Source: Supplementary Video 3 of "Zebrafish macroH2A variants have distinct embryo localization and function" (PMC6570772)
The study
The authors make transgenic zebrafish expressing GFP fusions of two macroH2A histone variants, mH2A1 and mH2A2, and examine their expression, DNA binding and function during early embryo development.

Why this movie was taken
It follows the mH2A2 fusion protein live in the later part of the imaged period; a companion movie covers 6 to 10 hours post-fertilization (hpf), and another follows mH2A1. The embryo is Tg(mH2A2:GFP-mH2A2), in which the GFP-mH2A2 fusion is driven by the promoter region the authors identified for mH2A2. Confocal time lapse, single panel, one whole embryo: grey is brightfield, green is the GFP channel. Imaging is stated to start at 10 hpf; the end is given as 22 hpf in the legend but 24 hpf in the file caption. The file has 25 frames; the frame interval is not stated. No clock or scale bar is visible in the frames provided.

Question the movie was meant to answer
Where in the embryo is GFP-mH2A2 protein detected over this period, and does its level or distribution change with time?

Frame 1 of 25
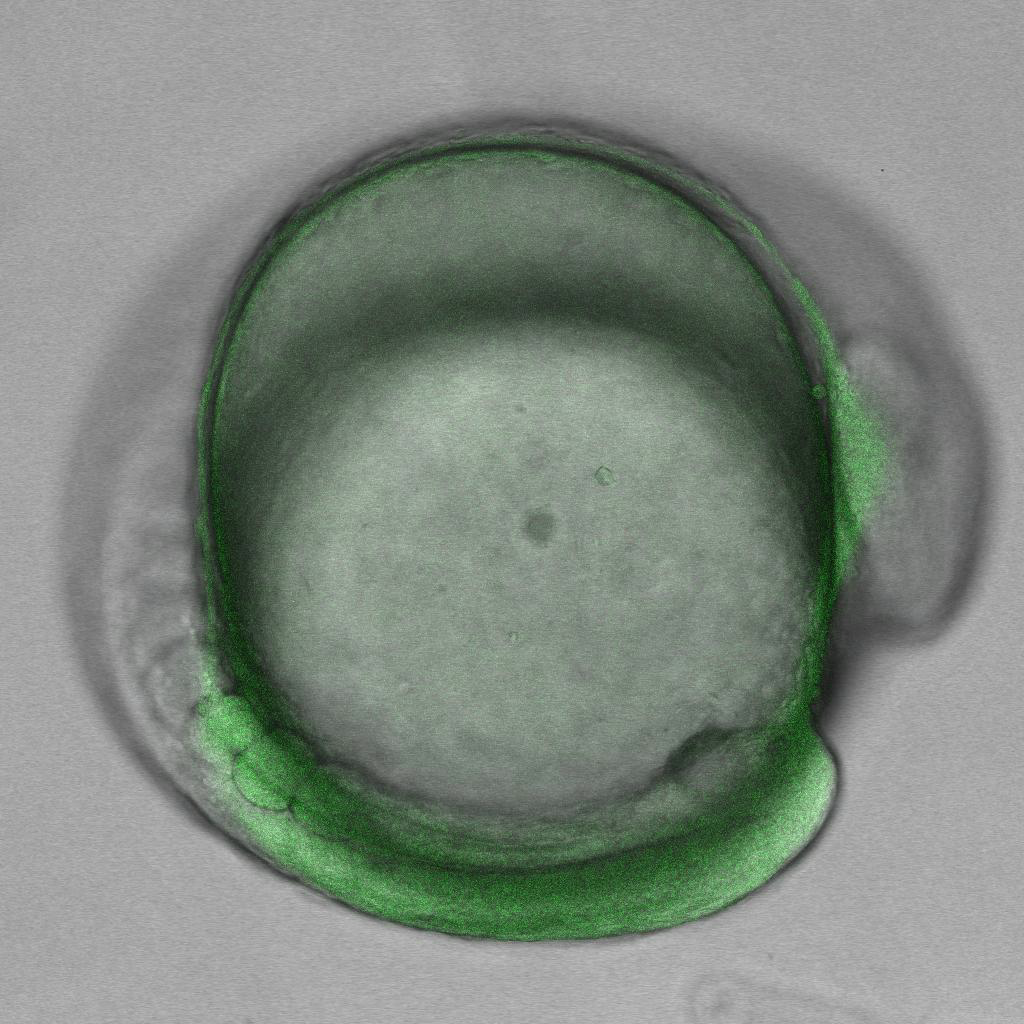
This zebrafish embryo is building its body axis around a large yolk cell, with the head at one end and the tail bud, which supplies cells to the growing trunk and tail, at the other. Its cells carry GFP-mH2A2 under the mH2A2 promoter region. MacroH2A replaces ordinary H2A in some nucleosomes and, in other systems, often marks repressed chromatin and stabilises cell identity. The fusion's signal therefore reports where promoter activity and protein stability together leave detectable protein; the movie asks whether that pattern or level changes as organs form.

Segmentation is already under way: the axis wraps the yolk and ends in a blunt, raised tail bud, facing a bulky head across a short gap, and rounded somite outlines are in focus where the labelled trunk begins. The companion movie, labelled as ending at 10 hpf, closes on an embryo with the same raised tail bud and roughly ten or more somites. The stage here is therefore probably near 12 somites, about 15 hpf by the usual staging (PMC5561127), rather than 10 hpf. GFP-mH2A2 is already present, strongest through the posterior trunk and tail bud, with a patch between head and yolk. The signal looks diffuse because single nuclei are not resolved here. Much of the head and anterior axis lies out of focus, so its weak signal may reflect the confocal plane rather than absent protein. The faint haze over the yolk may be largely autofluorescence.

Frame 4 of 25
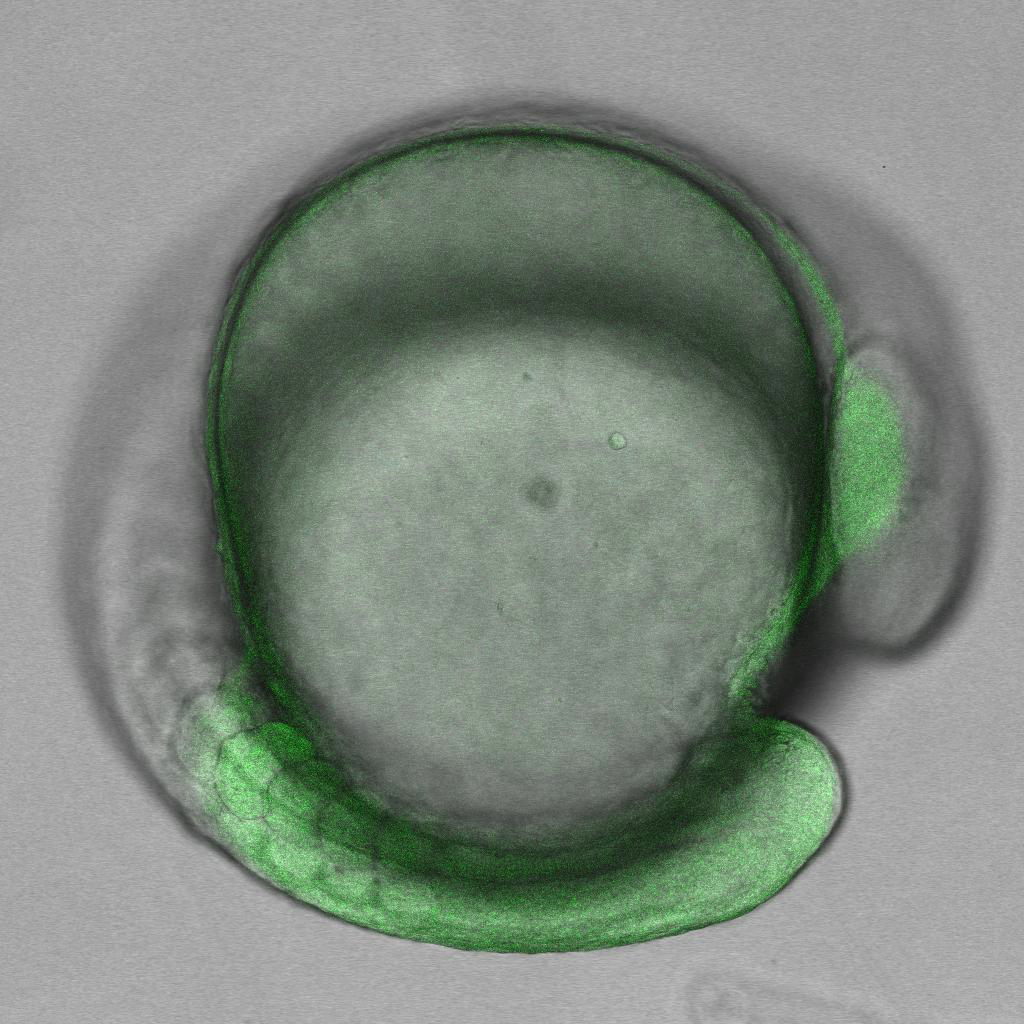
The embryo is extending its axis and partitioning it into somites. The tail bud has lifted from the yolk as a rounded knob, undercut by a deepening notch, while the yolk surface between it and the head draws inward. In zebrafish, convergence, continued supply of cells from the tail bud and notochord lengthening drive such outgrowth; which dominates here cannot be seen.

In the anterior part of the labelled trunk, more block-like units with sharp boundaries now line up toward the tail beyond the first rounded somites, as expected when presomitic mesoderm segments in sequence, although some may have turned into focus.

GFP-mH2A2 fills both segmented blocks and the unsegmented tail, so segmentation does not visibly switch it off. The patch beneath the head has grown into a sharper oval, perhaps eye primordium or other head tissue, and its signal is up by nearly a fifth. That could be protein accumulation, but the patch is also moving into the focal plane, and the trunk as a whole keeps almost the same level.

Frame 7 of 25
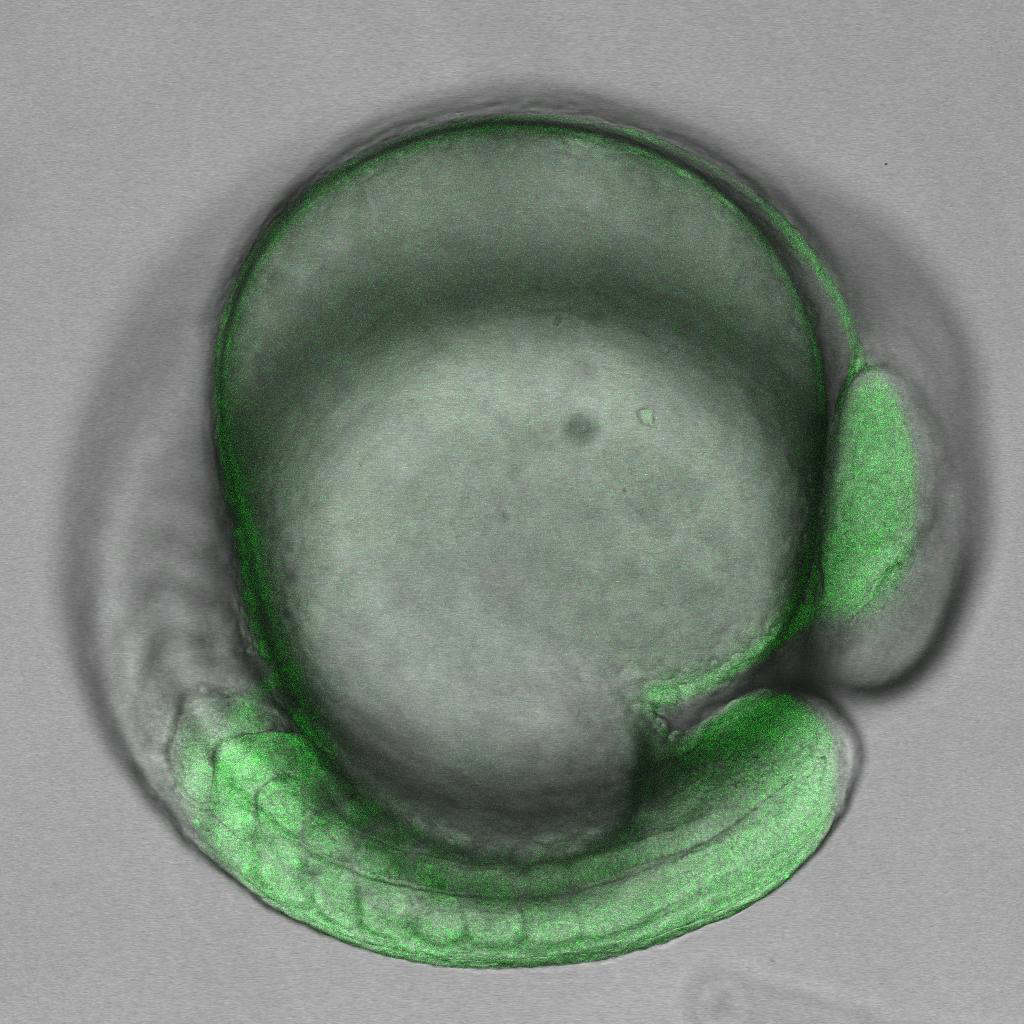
The embryo keeps segmenting its trunk while the tail bud pulls further free of the yolk. New somite boundaries appear toward the tail at roughly one per frame. If 25 frames span 12 to 14 hours, that fits the known zebrafish pace of about two somites per hour, though focus could reveal some boundaries. The notch under the tail has steadily become a deep cleft, and the yolk beside the trunk is narrowing, probably beginning its posterior extension. Long tissue interfaces now run into the tail, perhaps between notochord and flanking mesoderm.

GFP-mH2A2 persists in newly bounded somites and unsegmented tail, with no clear switch at the segmentation front. The head oval has enlarged and sharpened more than it has brightened, so morphogenesis or a shift in focus explains it better than rising protein; its shape still suits an eye primordium. A weaker labelled layer lines the yolk from head to cleft, perhaps epidermis or hatching-gland precursors.

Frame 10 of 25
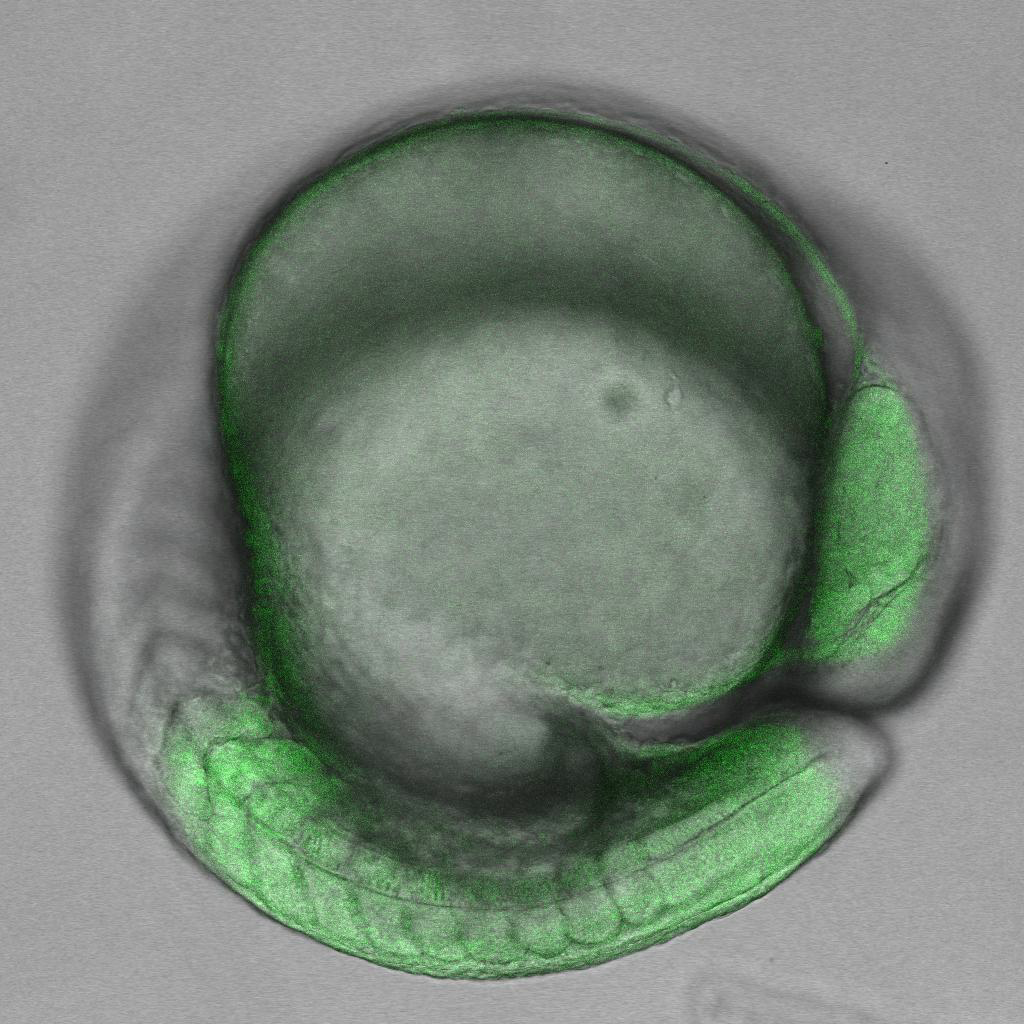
The embryo is lengthening its tail and probably beginning to reshape its eye. The tail bud tapers and reaches farther past the yolk, now lying against the front of the head, while the cleft beneath it steadily cuts deeper and leaves a narrower posterior yolk. Segmentation follows: about two more sharp somite boundaries form tailward, with unsegmented tissue still beyond them. Older somites, out of focus toward the head, look more V-shaped, as expected for zebrafish somites maturing into chevrons. Faint narrow transverse stripes also appear along the mid-trunk axis, probably notochord cells beginning to stack.

In the labelled head oval, a faint oblique line opens into a distinct double-edged furrow. This strengthens the eye-primordium reading; the furrow could be the optic vesicle folding or its border with lens or surface ectoderm, or an existing boundary coming into focus.

GFP-mH2A2 persists in somites, unsegmented tail and head oval without an obvious overall rise. The tail tip loses signal gradually but is also blurred, so it has probably left the focal plane rather than lost protein. The labelled layer continues along the deepening cleft, which fits a covering epithelium.

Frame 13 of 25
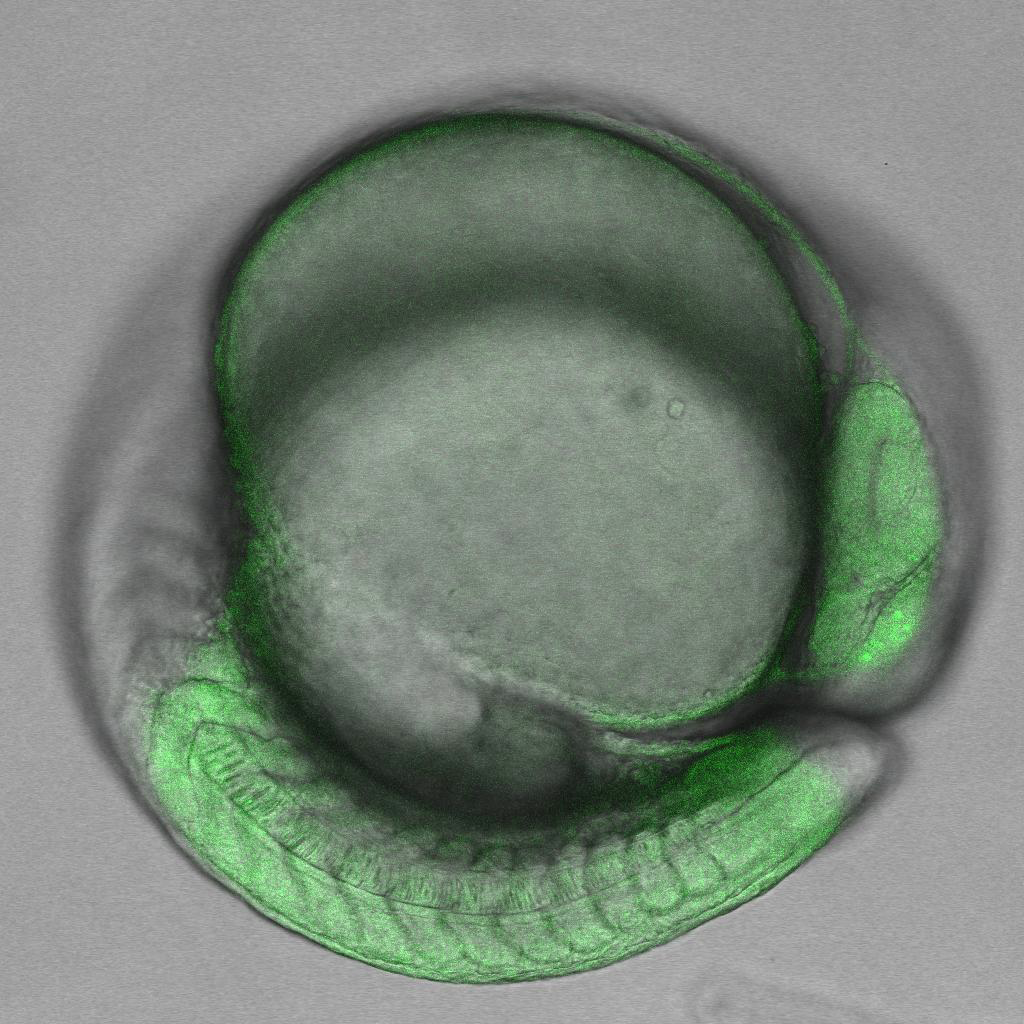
The embryo's notochord is becoming recognisable as an organised rod. The faint band of narrow transverse cells in mid-trunk becomes a sharply striped column reaching toward the head, with somite tissue on both sides. Such a "stack of coins" is known in zebrafish to arise as intercalating chordamesoderm cells flatten within a sheath, before vacuolation stiffens the rod. Its headward spread here comes mostly within one frame, so it probably owes much to tissue turning into focus, especially as anterior notochord normally matures first.

Segmentation continues with about two more tailward boundaries, while the tail tip advances little against the head, so unsegmented tissue shortens. Older somites have increasingly slanted borders.

The probable eye primordium gains an internal line that lengthens and curves into a narrow loop, possibly optic lumen or a forming lens boundary. The older furrow now looks more like an eye–forebrain or placode border.

GFP-mH2A2 persists in notochord and somites, about a quarter weaker in notochord than in the tissue dorsal to it. Beyond the furrow, at the front of the head, a vaguely brighter patch breaks up into a few distinct bright spots well above their surroundings. They could be high-expressing or rounded cells; the eye itself does not brighten.

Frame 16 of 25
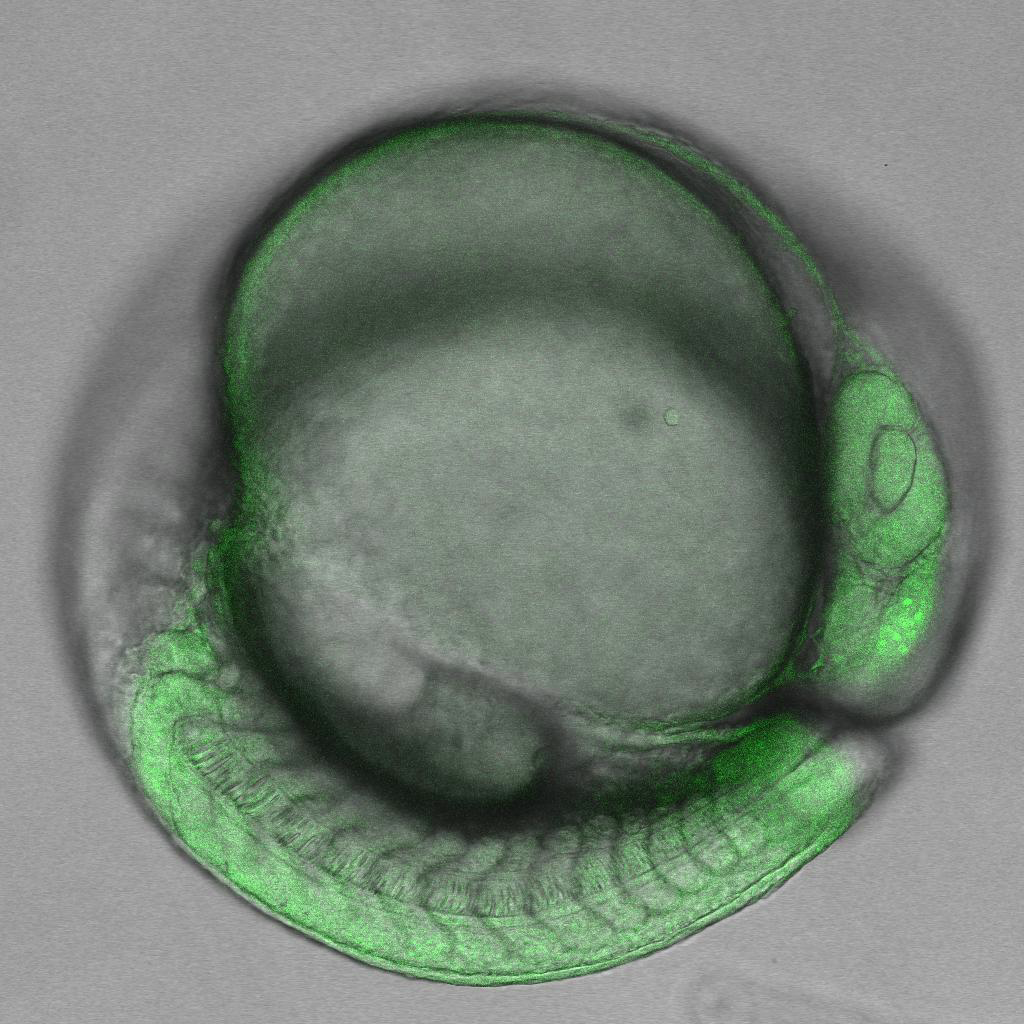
The embryo is now shaping its eye: the narrow internal loop in the eye primordium widens and closes into a sharply bounded oval, about twice as long as wide. This is most likely the lens primordium set into the optic cup, which fits roughly 20 hpf. I now favour lens over my earlier alternative of an optic lumen, because the enclosed tissue still carries GFP-mH2A2 rather than being an empty cavity.

Beyond the furrow, toward the front of the head, the bright spots increase from about four to seven or eight, and the bright area grows by more than half. These rounded units could be high-expressing cells, condensed chromatin in dividing or dying cells, or nuclei of forebrain or olfactory placode now in focus. In zebrafish the olfactory placodes gather beside the front of the brain at about this stage (PMC5561127).

In the trunk, curved somite borders now cross the striped notochord at mid-trunk, and its edge fades. The section has probably moved sideways into flanking muscle precursors; the notochord itself need not have changed. Rounded boundaries also continue into the tail, whose tip barely advances.

GFP-mH2A2 otherwise persists through the somites, tail and eye without a general rise.

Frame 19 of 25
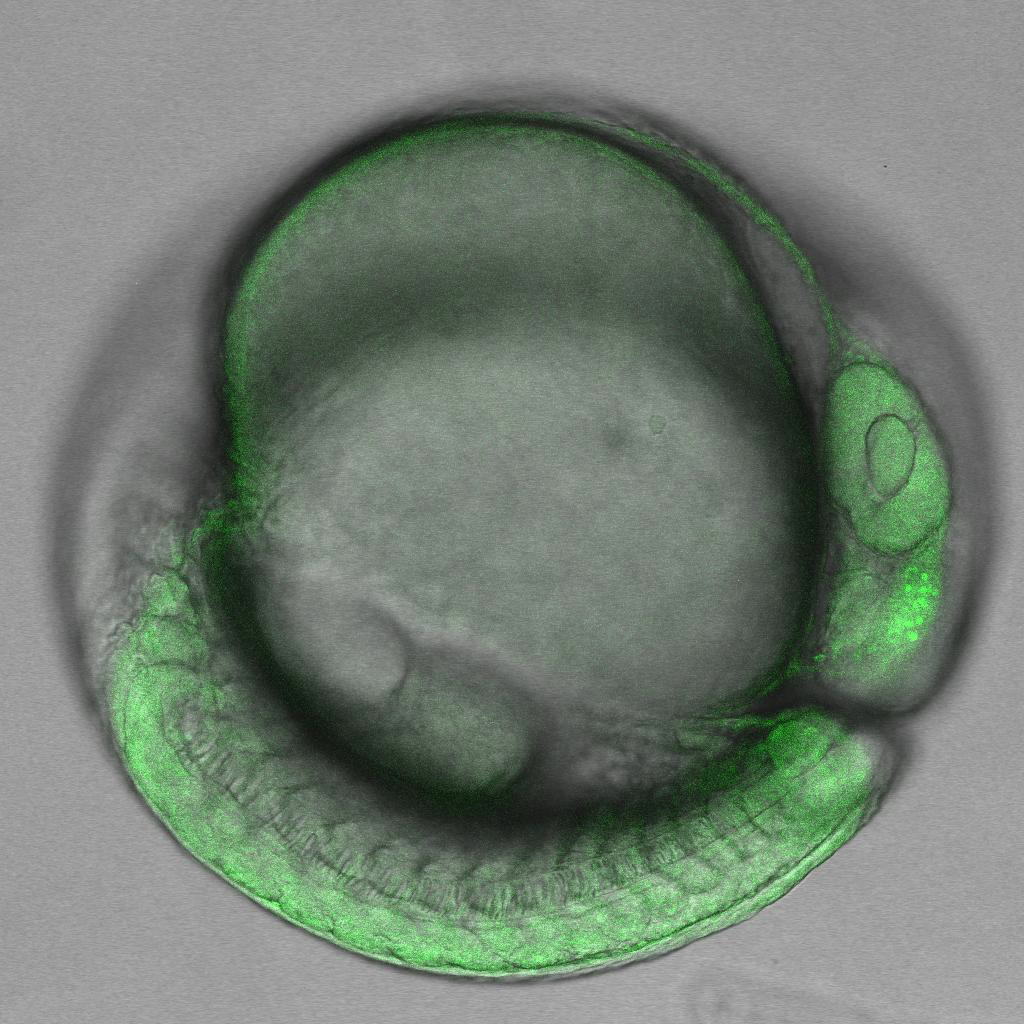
The embryo is rounding its lens inside the optic cup. The enclosed oval becomes steadily broader and smoother, while the surrounding eye gains a cleaner edge against the front of the head, as expected when a lens placode thickens into a solid mass. A short line now leaves the lower end of the lens; it may be the early choroid fissure, or simply the lens–retina border. Behind the eye, the space between the yolk and its covering epidermis has widened, possibly where the pericardial region will lie.

Striped notochord now continues farther toward the tail as the somite borders crossing it fade. That could be tailward maturation, but the somites probably just left focus as the trunk rolled. More labelled blocks also appear at the headward limit of the sharp trunk. The tail tip advances only slightly.

GFP-mH2A2 stays stronger in the tissue dorsal to the notochord, probably neural tube and somite, than in the notochord. The bright cluster at the front of the head keeps growing, from about seven resolved units to ten, and its area expands by about a fifth while the eye stays level. Such persistence and recruitment make brief mitotic condensation less likely, leaving a population accumulating fusion protein, more of it coming into focus, or dying cells. No general rise is evident.

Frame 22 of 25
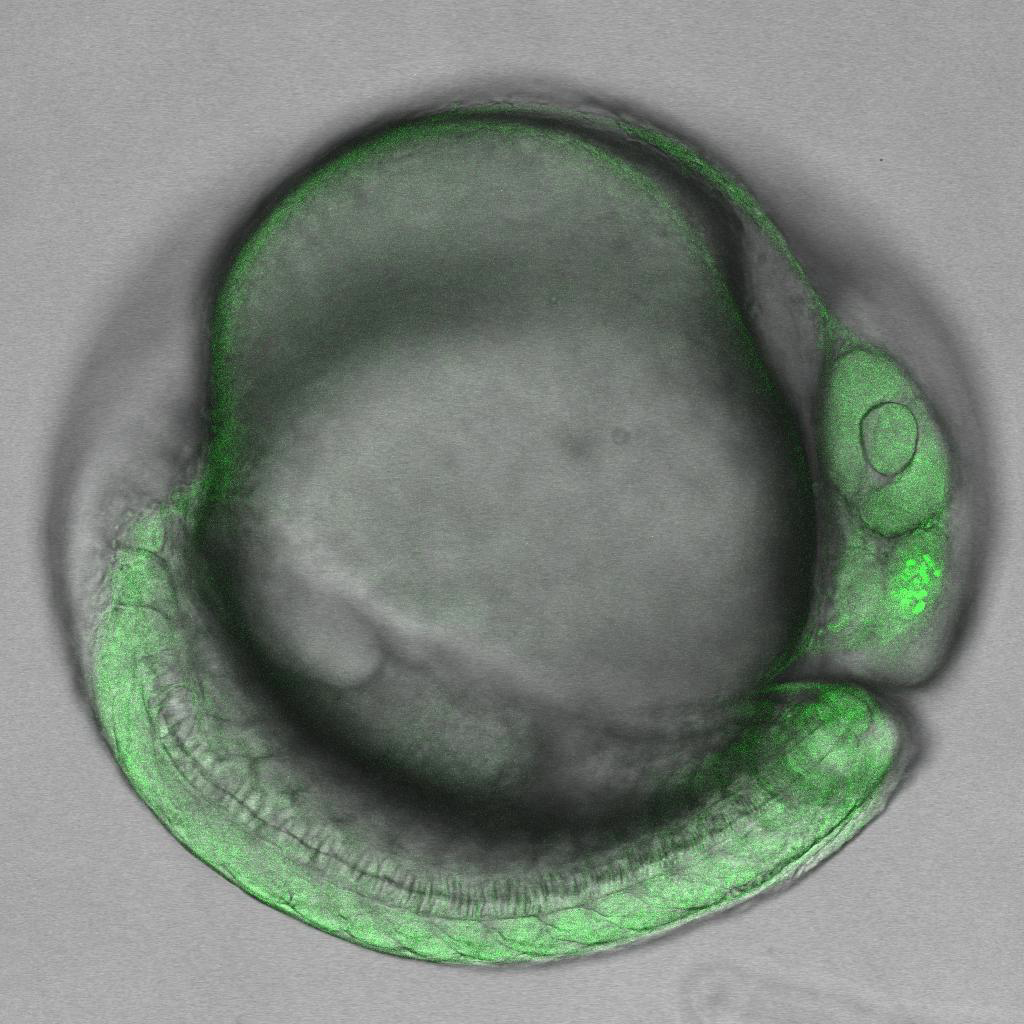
The embryo is rounding its lens further and refining its axial tissues more than lengthening its axis. The lens broadens and shortens from an upright oval, about 1.75 times longer than wide, to a nearly circular, sharply edged body, as expected when the placode becomes a compact mass within the optic cup. Its cells still carry GFP-mH2A2 at roughly the level of the surrounding eye. Behind the eye, the space between yolk and epidermis widens again to about twice its early width, perhaps the developing pericardial region.

Slanted, scalloped somites come into view dorsal to the mid-trunk notochord within a single frame, too abruptly for new segmentation, so the trunk probably rolled. Early muscle twitching could cause this in zebrafish of this age, but these frames cannot show it. The striped notochord gains a cleaner edge; a few larger rounded outlines toward its headward end may be vacuolating cells or neighbouring tissue. The tail tip comes into focus as a rounded, labelled bud and starts to lift toward the head.

GFP-mH2A2 persists without a general rise; the newly exposed somites look bright at first and then dim as the section moves on. At the front of the head, the bright cluster stops adding units and packs into crowded, rounded bodies of roughly nuclear or small-cell size. An olfactory-placode population is plausible, since these placodes normally coalesce into rounded clusters by about 21 hpf (PMC5561127), but dying cells remain possible.

